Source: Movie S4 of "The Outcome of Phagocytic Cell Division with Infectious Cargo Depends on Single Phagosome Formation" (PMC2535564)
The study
The authors let cultured mouse macrophage-like cells (line J774.16) ingest Cryptococcus yeasts or inert polystyrene beads, follow single cells by time-lapse microscopy, and ask what becomes of the ingested particles and the host cells over time, including in cells that divide.

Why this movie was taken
It is an example of a single host cell followed after taking up yeasts. According to the matching figure legend the yeast is Cryptococcus gattii; the cells were activated with LPS and interferon-gamma, and the yeasts were coated with an anti-capsule antibody to promote uptake. Greyscale images without any fluorescent marker, single panel, 20x objective. One frame every 4 min; the printed clock runs from 0 to 392 min, with 0 being the start of imaging, about 1 h after yeasts were added. There is no scale bar in the first and last frames; the field is a small crop of 100 by 117 pixels.

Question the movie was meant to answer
What happens to the host cell and to the yeasts it has ingested over the following hours?

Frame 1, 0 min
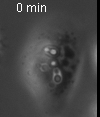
The system is a single activated J774 macrophage carrying *Cryptococcus gattii* yeasts. Antibody on the yeast capsule normally engages Fc receptors, which drive actin-rich membrane around each particle and enclose it in a phagosome. This compartment then acidifies and fuses with lysosomes, while LPS and interferon-gamma boost the cell's production of reactive oxygen and nitrogen species. In other studies, cryptococci often survive this treatment and bud inside phagosomes. The movie therefore asks whether the yeasts are killed, persist or multiply, or leave, and whether the host survives, divides or lyses.

About an hour after yeasts were added, the macrophage is broad and spread, tapering toward its ends, with no sign of rounding or rupture. Several yeasts cluster near its centre beside dark, granular cytoplasm that is probably rich in organelles and vesicles. Two are paired with a smaller body, each pair within a common outline, which suggests a mother and bud sharing a phagosome, although two neighbouring yeasts would look similar. Another compact bright body and fainter rings are probably further yeasts or vacuoles. Bright cores versus ringed profiles most likely reflect focal height, so they cannot tell us which yeasts are alive. Without a membrane marker, internalization is inferred from their position within the cell.

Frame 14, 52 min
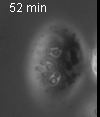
The macrophage stays alive and motile while keeping its yeast load. It draws in its tapered ends and becomes a more compact oval, and on the way it pushes out a dark, pointed protrusion at one end by 16 min that is gone by 24 min. Dark cytoplasm extends briefly at the opposite end around 44 min. Such quick extension and retraction is probably actin-driven ruffling and actomyosin contraction, so the rounding need not mean injury or mitosis.

The yeasts travel with the cell and none leaves, which supports their being internalized. Both mother-and-bud-like pairs stay together, and the lower one tilts as a unit, as expected for joined cells or cells sharing a phagosome. The compact bright body later appears as a ring, and yeasts brighten and dim reversibly, which fits changing focal height rather than death. The small bodies beside the middle yeast are clearer now, but faint rings were already there at 0 min, so new budding is not established.

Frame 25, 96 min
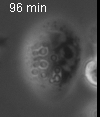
The yeasts may be growing inside the living macrophage. By 88 min a small body has appeared against the larger yeast of the lower pair, and at 96 min it is a distinct bright lobe. It was not visible at 80 min and stays attached, so it is probably a bud, which would mean this yeast is alive despite host activation. The pair also turned as the lobe appeared, so an existing bud or a small neighbouring yeast may have rolled into view; continued enlargement would settle it. The other yeasts regroup without any clear gain or escape.

The macrophage spreads its granular margins around 60–68 min, draws them in by 72 min, and repeats this around 84–96 min, probably by cycles of actin protrusion and actomyosin contraction. The dark bodies I had grouped with organelle-rich cytoplasm sit in a paler, bounded zone and are more likely nucleoli in an intact interphase nucleus, so this rounding is not mitotic. Beside it a second rounded body with a dark centre and pale border becomes clear as the cell spreads at 60–64 min and persists. It is probably a second nucleus, making this host binucleate, although a large vacuole or a lobe of the first nucleus is possible.

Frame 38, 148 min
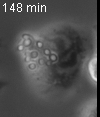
The macrophage moves its yeasts abruptly to one side while its nucleus most likely stays in interphase. Mostly between 132 and 136 min the yeasts shift as a group away from the nuclear region, making the cell edge bulge. Their largely preserved arrangement suggests that cytoplasmic and cortical remodelling carries them rather than separate transport of each phagosome. None visibly leaves, but if the cell later divides, this lopsided position could give one daughter most of the load.

The nucleoli blur at 132–144 min as the cell body changes shape, and by 148 min a dark, curved band lies in a paler zone. The second bounded body keeps its dark centre through 140–148 min and the cell stays spread rather than rounding, so a change in focus or nuclear orientation explains this better than nuclear breakdown and condensed chromosomes.

The suspected bud persists beside its yeast. By 128–132 min its centre lies about a fifth farther from the yeast's centre than at 96 min, and by 136–140 min it is a distinct round body. Growth would do this, though rotation in the focal plane could contribute, so it supports budding without proving it. Another small body beside the uppermost yeast becomes distinct by 136–140 min, but a faint profile was already there.

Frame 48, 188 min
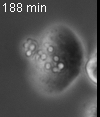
The macrophage rounds up while some of its yeasts are left in a narrow-necked bulge, still joined to the cell body. The change is quick: the edge gradually smooths through 180 min, then by 188 min the cell is compact with a brighter rim, as expected when cortical actomyosin contracts and the cell thickens. The cell could be pulling away from peripheral yeasts, blebbing around them or starting to expel them; no separation is visible.

The two paler, bounded zones with dark nucleolus-like bodies are clear from about 152 to 176 min and partly visible to 184 min. By 188 min nuclear detail is lost in uniformly dark cytoplasm, so mitotic entry may now be starting, though thickening alone could hide the nuclei.

Yeast budding now looks likely. One yeast near the cell's middle becomes pointed by 156–160 min and carries a distinct lobe by 164 min. From 160 to 176 min the lobe broadens and moves farther from its parent's centre while the parent changes less, as a growing bud would, although rotation could contribute. The large bright yeast that carried the earlier suspected bud becomes pointed at 172–176 min, and by 180 min a new small body lies between it and that older one. A ringed yeast that had moved off alone by 156 min drops from view by 188 min, but refocusing or regrouping could explain that.

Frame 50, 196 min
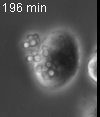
The macrophage keeps contracting into a compact, thick body while its yeasts shift to one side, so more of the load now lies at or beyond the main cell margin. The cell narrows mostly by 192 min and its rim sharpens, as expected from cortical actomyosin tension and loosening attachments. As that edge draws in, a second group of three yeasts joins the four in the bulge; the rest lie close behind the border.

The yeasts move outward as well as the margin retreating, so simple withdrawal is not the whole story. Host contraction may be pushing phagosomes aside, either by crowding during pre-mitotic rounding or as an early step of expulsion. In other studies, live macrophages expel cryptococci without lysing. Here the outer groups still share a faint envelope with the cell, so release is not shown.

The rim is unbroken, arguing against gross lysis. No chromosomes are resolved in the dark cytoplasm, leaving mitosis unproven. Two-lobed yeasts stay paired without clear enlargement.

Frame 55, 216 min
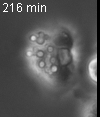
The macrophage is probably leaving the rounded stage of mitosis and beginning to divide, with its yeasts still attached. It stays compact with a smooth, bright rim through 208 min, then changes within about 8 minutes. At 212 min the uniform dark cytoplasm starts to split around a pale body, and by 216 min dark masses lie on either side of it and the far edge dips in between them. This is what the onset of anaphase and cleavage would produce after about 20 minutes of rounding. In another yeast-laden macrophage of the same study, a rounded cell likewise lost its smooth rim within minutes, just before it blebbed and became two cells. Chromosomes are not resolved here, so injury, which could also dim the rim, is not excluded; the cytoplasm stays dark and no yeasts scatter.

The pale body becomes sharply bounded and angular by 216 min. It lies where a cleavage zone would form and may be a bleb or fold of the remodelling surface; a vacuole or nucleus is possible.

The neck of the bulge fills in, and by 216 min the outer yeasts lie within one broad, continuous outline. Cytoplasm has probably flowed back around phagosomes that never detached, so early expulsion now looks unlikely. Yeast growth is not evident.

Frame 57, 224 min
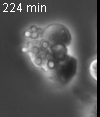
The macrophage is dividing with vigorous blebbing, probably in early cytokinesis. Two unequal lobes swell on the side away from most yeasts, with a cleft between them. The upper lobe balloons into a smooth, paler dome mostly by 220 min and then enlarges only slightly, while the lower one becomes broader and darker. Such swelling is expected where membrane bulges from a weakened cortex as a contractile ring squeezes the middle, and transient blebs are common in dividing cells. Blebbing from injury would look similar in two such frames, but neither lobe collapses and the rim stays unbroken, so lysis is not shown.

The angular body rounds within 4 minutes into a mottled, dark-bordered structure at the cleft. Changing shape this fast, it is more likely a bleb or fold of the cleavage region than a nucleus. No paired chromosome masses are visible, so the division reading rests on the cleft and the two lobes.

The yeasts stay clustered as the margin around them tightens, leaving one bright yeast projecting at the edge but apparently still attached. There is no clear growth or release.

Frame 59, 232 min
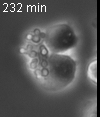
The macrophage is very probably dividing. The cleft on the side away from the yeasts cuts inward, mostly between 228 and 232 min, and now separates two smooth, dark lobes of similar size. This is what an actomyosin furrow pinching from one side would produce, at a speed normal for cytokinesis. Smooth lobes have replaced the unequal ballooning, as expected when transient division blebs are reabsorbed. The mottled body at the cleft moves against the lower lobe by 228 min and is no longer distinct at 232 min, which fits a bleb or fold being taken back rather than a nucleus. Separated chromosomes are still not resolved, so a deep constriction between two blebs remains possible.

The yeasts stay in a cluster spanning both lobes. About four lie beside the upper lobe and most of the rest beside the cleft and lower lobe, suggesting an uneven share. The yeast-laden side still bridges the lobes, so the final partition is undecided, and no yeast visibly leaves.

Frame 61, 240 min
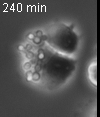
The macrophage appears to be completing the partition of its body into two daughters. Their facing surfaces close together, mostly by 236 min. By 240 min a thin, bright seam, rather than an open wedge, runs from the free side to the uppermost yeasts. This fits late cytokinesis, with furrow ingression separating two rounded cells that then press together. It weakens the alternative of two blebs, although no daughter nuclei are resolved and a cytoplasmic bridge could persist among the yeasts.

Both cells become more angular, and the upper one has a short, dark projection by 240 min, probably renewed actin protrusion as the cortex relaxes.

The seam leaves the upper four yeasts beside the upper daughter and most of the others beside the lower one, so inheritance looks unequal; ownership of the outermost yeasts is unclear. A two-lobed profile in the lower cluster resolves into a ring and a smaller separate body by 236 min. This could be a bud detaching or merely neighbouring yeasts moving apart. No yeast escapes.

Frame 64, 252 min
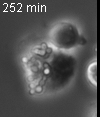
The two daughters are probably pulling apart, with nearly all the yeasts going to one of them. The bright gap between them widens from 244 min. Until 248 min the upper daughter still extends pale cytoplasm toward the uppermost yeasts, but by 252 min it has drawn that in and become a compact, round cell with no yeast visible inside. A dark knob on its far side is probably a bleb or a short actin-driven protrusion.

The uppermost group of four yeasts moves with the lower daughter and now lies across the gap from its sister, so my assignment of that group to the upper daughter looks wrong. Probably the yeast-filled phagosomes, crowded on one side before cleavage, stayed with the cytoplasm that became the lower cell. A thin midbody bridge could still link the daughters near these yeasts.

The yeasts crowd and overlap, blurring some outlines, so no new bud can be claimed. The bright yeast and its smaller partner stay paired, and none escapes.

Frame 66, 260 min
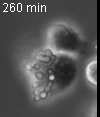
The two daughters now behave as separate, motile cells, and the lower one keeps nearly all the yeasts. The upper daughter throws out a thin, streaked sheet on its free side by 256 min, as its dark knob disappears. By 260 min it has pulled the sheet back and has a faint, dark extension on the opposite side. Such reversals within 4 minutes suggest actin-driven protrusions that fail to anchor, as a daughter regains its grip after division. The cells remain close together, so my "pulling apart" was too strong; a midbody bridge could persist.

The lower daughter becomes more angular and draws in a faint sheet beyond the yeasts, which shift inward toward its dark cytoplasm, probably with the contracting margin. Its middle yeasts resolve from an overlapping clump into two separate rings, more likely by flattening or rearrangement than growth. The uppermost four still move as a group within a faint outline, perhaps a shared phagosome or the cell's edge. No yeast escapes.

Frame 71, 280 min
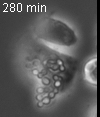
The two daughters are re-spreading after division, and the upper one is probably polarizing to migrate. Its dark extension enlarges by 264 min and withdraws by 272 min. By 276 min the cell has stretched out, with a thin, pale sheet at one end and a pointed tail at the other. The tail is gone by 280 min while the sheet remains, as expected when actin pushes a leading lamella and actomyosin pulls in the rear. The gap between the sisters widens, with no bridge visible.

The lower daughter flattens too: its dark cytoplasm pales and a broad sheet spreads beyond the yeasts. Faint rings appear in this sheet at 276 min, probably macropinosomes formed by ruffling, although defocused yeasts are possible.

The yeasts stay with this daughter. One small body beside the outer ringed yeast is distinct from 264 min, and another beside the bright yeast's partner from 272 min. Both persist and may be buds, but flattening could have exposed existing ones.

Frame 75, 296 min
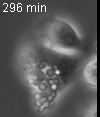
The lower daughter is loosening its uppermost clump of yeasts while keeping every visible one. Yeasts that overlapped at 280 min separate mostly by 288–292 min, and a ringed one now lies apart from a larger ring with two small neighbours. Flattening cytoplasm and phagosome transport probably spread them. The pale space between them could be a shared, swollen phagosome or thin cytoplasm. Bodies emerging from an overlapping clump do not show growth. The two suspected buds persist without clear enlargement. The yeast mass also shifts away from the sister as dark cytoplasm widens behind it.

The upper daughter has not settled on a front, so my reading of polarization toward migration was premature. It withdraws its sheet and extends dark cytoplasm on the opposite side by 284–288 min, reverses to a streaked sheet by 292 min, then draws much of that back and protrudes again opposite by 296 min. This suggests competing actin-driven fronts with weak adhesion.

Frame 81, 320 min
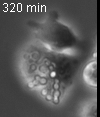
The lower daughter is pulling in its yeast-filled end and spreading sideways, so its load is reorganized but not released. Its tapered tip shortens and rounds, mostly from 312 to 320 min, as expected if actomyosin retracts that margin while the sheet broadens behind it. The yeast chain swings as a unit toward the cell axis, while the central bright yeast moves up toward the dark cytoplasm by 316–320 min.

The small body beside this bright yeast, between it and its partner, stays at the same contact point and is clearest at 300–304 min, keeping a bud possible. Body and partner then dim together and are indistinct by 312 min, before the bright yeast moves. Because the established partner fades as well, tilting or a height change is the likely cause, and fading does not show whether the small body was attached. A dim body near the outer ringed yeast sharpens but was already present, so growth remains unproven.

The faint rings in the sheet persist and become crisp by 316–320 min. This weakens my macropinosome reading: they are more likely yeasts coming into focus, or long-lived vacuoles.

The yeast-free sister keeps protrusions longer: one dark extension appears by 308 min and persists while others form, suggesting better adhesion but still no single front.

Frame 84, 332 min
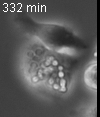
The lower daughter gathers its yeasts inward as its cell body flattens. The yeast-filled end retracts gradually to 328 min, and the four-body chain moves with it toward the cell centre. The dark cytoplasm pales mainly between 324 and 328 min, as expected if a thick region spreads thin. By 332 min a faint sheet seems to extend beyond the yeasts, so the margin is probably advancing again while the load stays central. Retrograde actin flow or dynein-driven phagosome transport could do this.

The bright yeast dims as it moves inward, and the ringed yeast near it loses its outline, most likely through height changes and overlap rather than death or digestion. A small body at the inner end of the chain becomes rounder and clearer but was already present, so it does not prove budding. No yeast visibly escapes.

The yeast-free sister thins briefly at 324 min, exposing nucleus-like detail, and extends a new process. It loses its middle protrusion and by 332 min is stretched between two opposite ends, suggesting competing fronts are narrowing to one axis.

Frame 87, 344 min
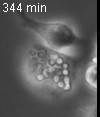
The lower daughter carries its whole yeast load as one unit toward the side where its dark cytoplasm lies, mostly after 336 min. The yeasts keep their spacing while the broad sheet behind them stays spread, so the cell is moving its contents within a stable footprint rather than retracting that margin. Cytoplasmic flow or a shift of the cell body could do this; separate transport of each phagosome would be expected to scatter them more.

The dark-centred rings move partly with the load, and the larger keeps a concentric outline. They have lasted about an hour without obvious shrinkage, which further weakens my macropinosome idea, though yeasts and stable vacuoles remain possible. Paired yeasts show no clear enlargement, and none escapes.

The yeast-free sister withdraws its pointed end by 336 min, pushes a broad dark extension there by 340 min and mostly retracts it by 344 min. Its opposite process persists and narrows, suggesting that end adheres better while actin-driven protrusion and actomyosin contraction alternate at the other.

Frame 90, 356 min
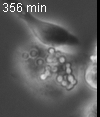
The lower daughter flattens and spreads its yeasts apart while keeping them inside. The uppermost two-lobed profile separates: by 352 min one bright yeast stands alone near the border with the sister, and by 356 min only a dim ring lies between it and the next yeast. Two neighbours may have moved apart as the cytoplasm thinned, or a finished bud may have detached; separation alone cannot tell these apart. The load no longer keeps its spacing, so the tight, unit-like transport I described has loosened.

At the far end of the load, a small lobe becomes distinct beside the outer yeast by 352 min and persists. It could be a bud, but the chain rearranges at the same time, so rotation remains possible. A third dark-centred ring sharpens from a tear-shaped profile. It is the ringed yeast that separated from the uppermost clump earlier, now at a different height. By 356 min all three rings lie farther from the main load; the other two may be yeasts or stable vacuoles.

The yeast-free sister throws out two dark protrusions by 348 min, merges or replaces them with one upturned process by 352 min, then retracts to a spindle. Its opposite process persists and thickens, suggesting firmer adhesion there.

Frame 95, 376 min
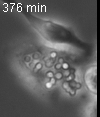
The lower daughter keeps thinning around its load, and the ring nearest the main cluster shows a yeast's bright core. This is the ringed yeast that left the uppermost clump earlier, not one of the two faint rings first seen in the sheet, so it does not settle what those are. Its core brightens by 364 min and a small attached lobe is distinct from 368 min to 376 min. The yeast already had a tapered extension while it looked tear-shaped, so the lobe may be an existing bud turning into view rather than a new one; a neighbour coming into focus would look similar. The other two rings stay dark-centred, so they may be yeasts at another height or vacuoles.

More separate yeasts become countable within the cluster, mostly by 364–372 min, probably through spreading rather than multiplication. The lobe on the outer yeast persists and projects more clearly, strengthening the bud interpretation without proving growth. A mottled, bounded body below the uppermost yeast sharpens by 372 min and could be the nucleus or a crowded phagosome. No yeast visibly escapes.

The yeast-free sister keeps its anchored process while the opposite end extends by 360 min, shortens by 372 min and extends farther by 376 min.

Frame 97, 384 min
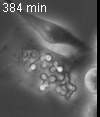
The yeast-laden daughter carries its load away from the rounded neighbouring cell while the yeasts loosen into small groups. The shift is steady across both 4-minute steps. The two dark-centred rings move away from that neighbour too, but at 380 min they also shift toward the sister while the main load moves slightly away from her; by 384 min they travel with the load. The cytoplasm is therefore probably stretching around the phagosomes for part of the time as well as carrying them. Its broad sheet loses its bright border, as expected if that region thins.

The mottled body below the uppermost yeast resolves into a rounded profile and a dimmer one, so a crowded group of yeasts now seems likelier than the nucleus I suggested. Two trios taper toward shared contact points, which could be mother–bud junctions, antibody-linked neighbours or yeasts held in a tight phagosome. The lobe on the bright yeast nearest the rings dims by 384 min but is still faintly outlined, as a change of focus would do; the outermost lobe persists. Nothing escapes.

The yeast-free sister throws up a curled ruffle at 380 min and withdraws it by 384 min, still anchored at its opposite process.

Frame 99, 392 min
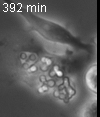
The yeast-laden daughter ends the movie alive and spread, still holding its load beside a sister with no visible yeasts. Little moves until 388 min; by 392 min the yeasts shift farther from the sister and several pairs reorient. The upper pair brightens together, and two members of the neighbouring trio become joined by a bright neck. That looks like a mother and bud, but forming within 4 minutes it more likely reflects rotation or focal height than growth. The lobe on the bright yeast nearest the dark-centred rings is clear again, so its dimming was probably optical. The rings share an angular pale border, perhaps one phagosome or vacuole.

The sister stays spindle-shaped, and its lower edge ruffles while one tip lengthens.

Over 392 minutes, the host very probably divided and passed essentially all its visible yeasts to one daughter, without visible lysis or expulsion. Roughly twenty yeast profiles are countable now, against eight or nine at the start and eleven or twelve at 136–176 min, when the undivided host was already spread and its yeasts well separated. Flattening alone is therefore a weak explanation, and intracellular budding is very likely.

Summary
An antibody-coated yeast normally engages Fc receptors, and actin-driven uptake encloses it in a phagosome that the host tries to make lethal. Here the macrophage starts spread and alive, with eight or nine yeast-like profiles near a nucleus and a probable second nucleus. Until about 180 min it alternately spreads and contracts, carrying its load; mostly between 132 and 136 min the yeasts shift abruptly to one side. Several gain small lobes, and one at 160–176 min broadens and moves outward like a growing bud. At 188–196 min the host rounds up, probably under cortical actomyosin tension for mitosis, while yeasts bulge from its margin. Cleavage begins by 212–216 min amid blebbing, the furrow cuts between two lobes by 232 min, and two cells are distinct by 252 min. Chromosomes are never resolved, but two persistent, separately moving cells make division very likely. Essentially all visible yeasts stay with the lower daughter. Both daughters re-spread; the laden one rearranges its yeasts, while its sister becomes spindle-shaped by 332 min. By 392 min about twenty profiles are countable.

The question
The host survives more than six hours of imaging, very probably divides (rounded by 188 min, two cells by 252 min), and shows no lysis. Its yeasts are neither cleared nor visibly expelled: the bulge at 196 min is drawn back into the cell. One daughter inherits essentially the whole visible load, seen at 252 min and still true at 332 and 392 min. Yeast multiplication is very likely: profiles rise from eight or nine at 0 min to eleven or twelve at 136–176 min, when the undivided host was already spread, and to about twenty by the end. Small lobes appear on several yeasts, some persisting or enlarging. Overlap and rotation keep this short of proof, since no bud was followed from emergence to clear release. Viability of individual yeasts and later fate remain unanswered.

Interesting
1. The phagosomes are lopsided before cleavage (from 136 min, still so at 196 min), and one daughter inherits them. Clustering, or links between phagosomes, could make yeasts segregate as a block rather than independently. The unequal outcome is clear here, but the mechanism is a guess. It is not universal: in this study's companion movies one dividing cell also gives its load to one daughter, while another splits it between both. Scoring many divisions against bead-loaded cells, with tubulin and LAMP1 labels, would test it.

2. Dark-centred rings share an angular pale border at 392 min. Several yeasts may occupy one fused phagosome, which could help keep a load together, or the border may be cytoplasm squeezed between separate phagosomes. Spacious phagosomes holding multiple cryptococci are described in other work (PMC1988836). Confidence is low here. A live phagosomal-membrane reporter with confocal stacks, or electron microscopy of the same cell, would distinguish these.

3. The daughters behave differently: the yeast-free one repeatedly protrudes and elongates, while the laden one stays broad (332, 392 min). Cargo may hinder polarization, or the sisters may simply adhere differently. The difference is visible, but its cause is uncertain. Tracking sister pairs with varied yeast or bead loads, with an actin reporter, would test it.

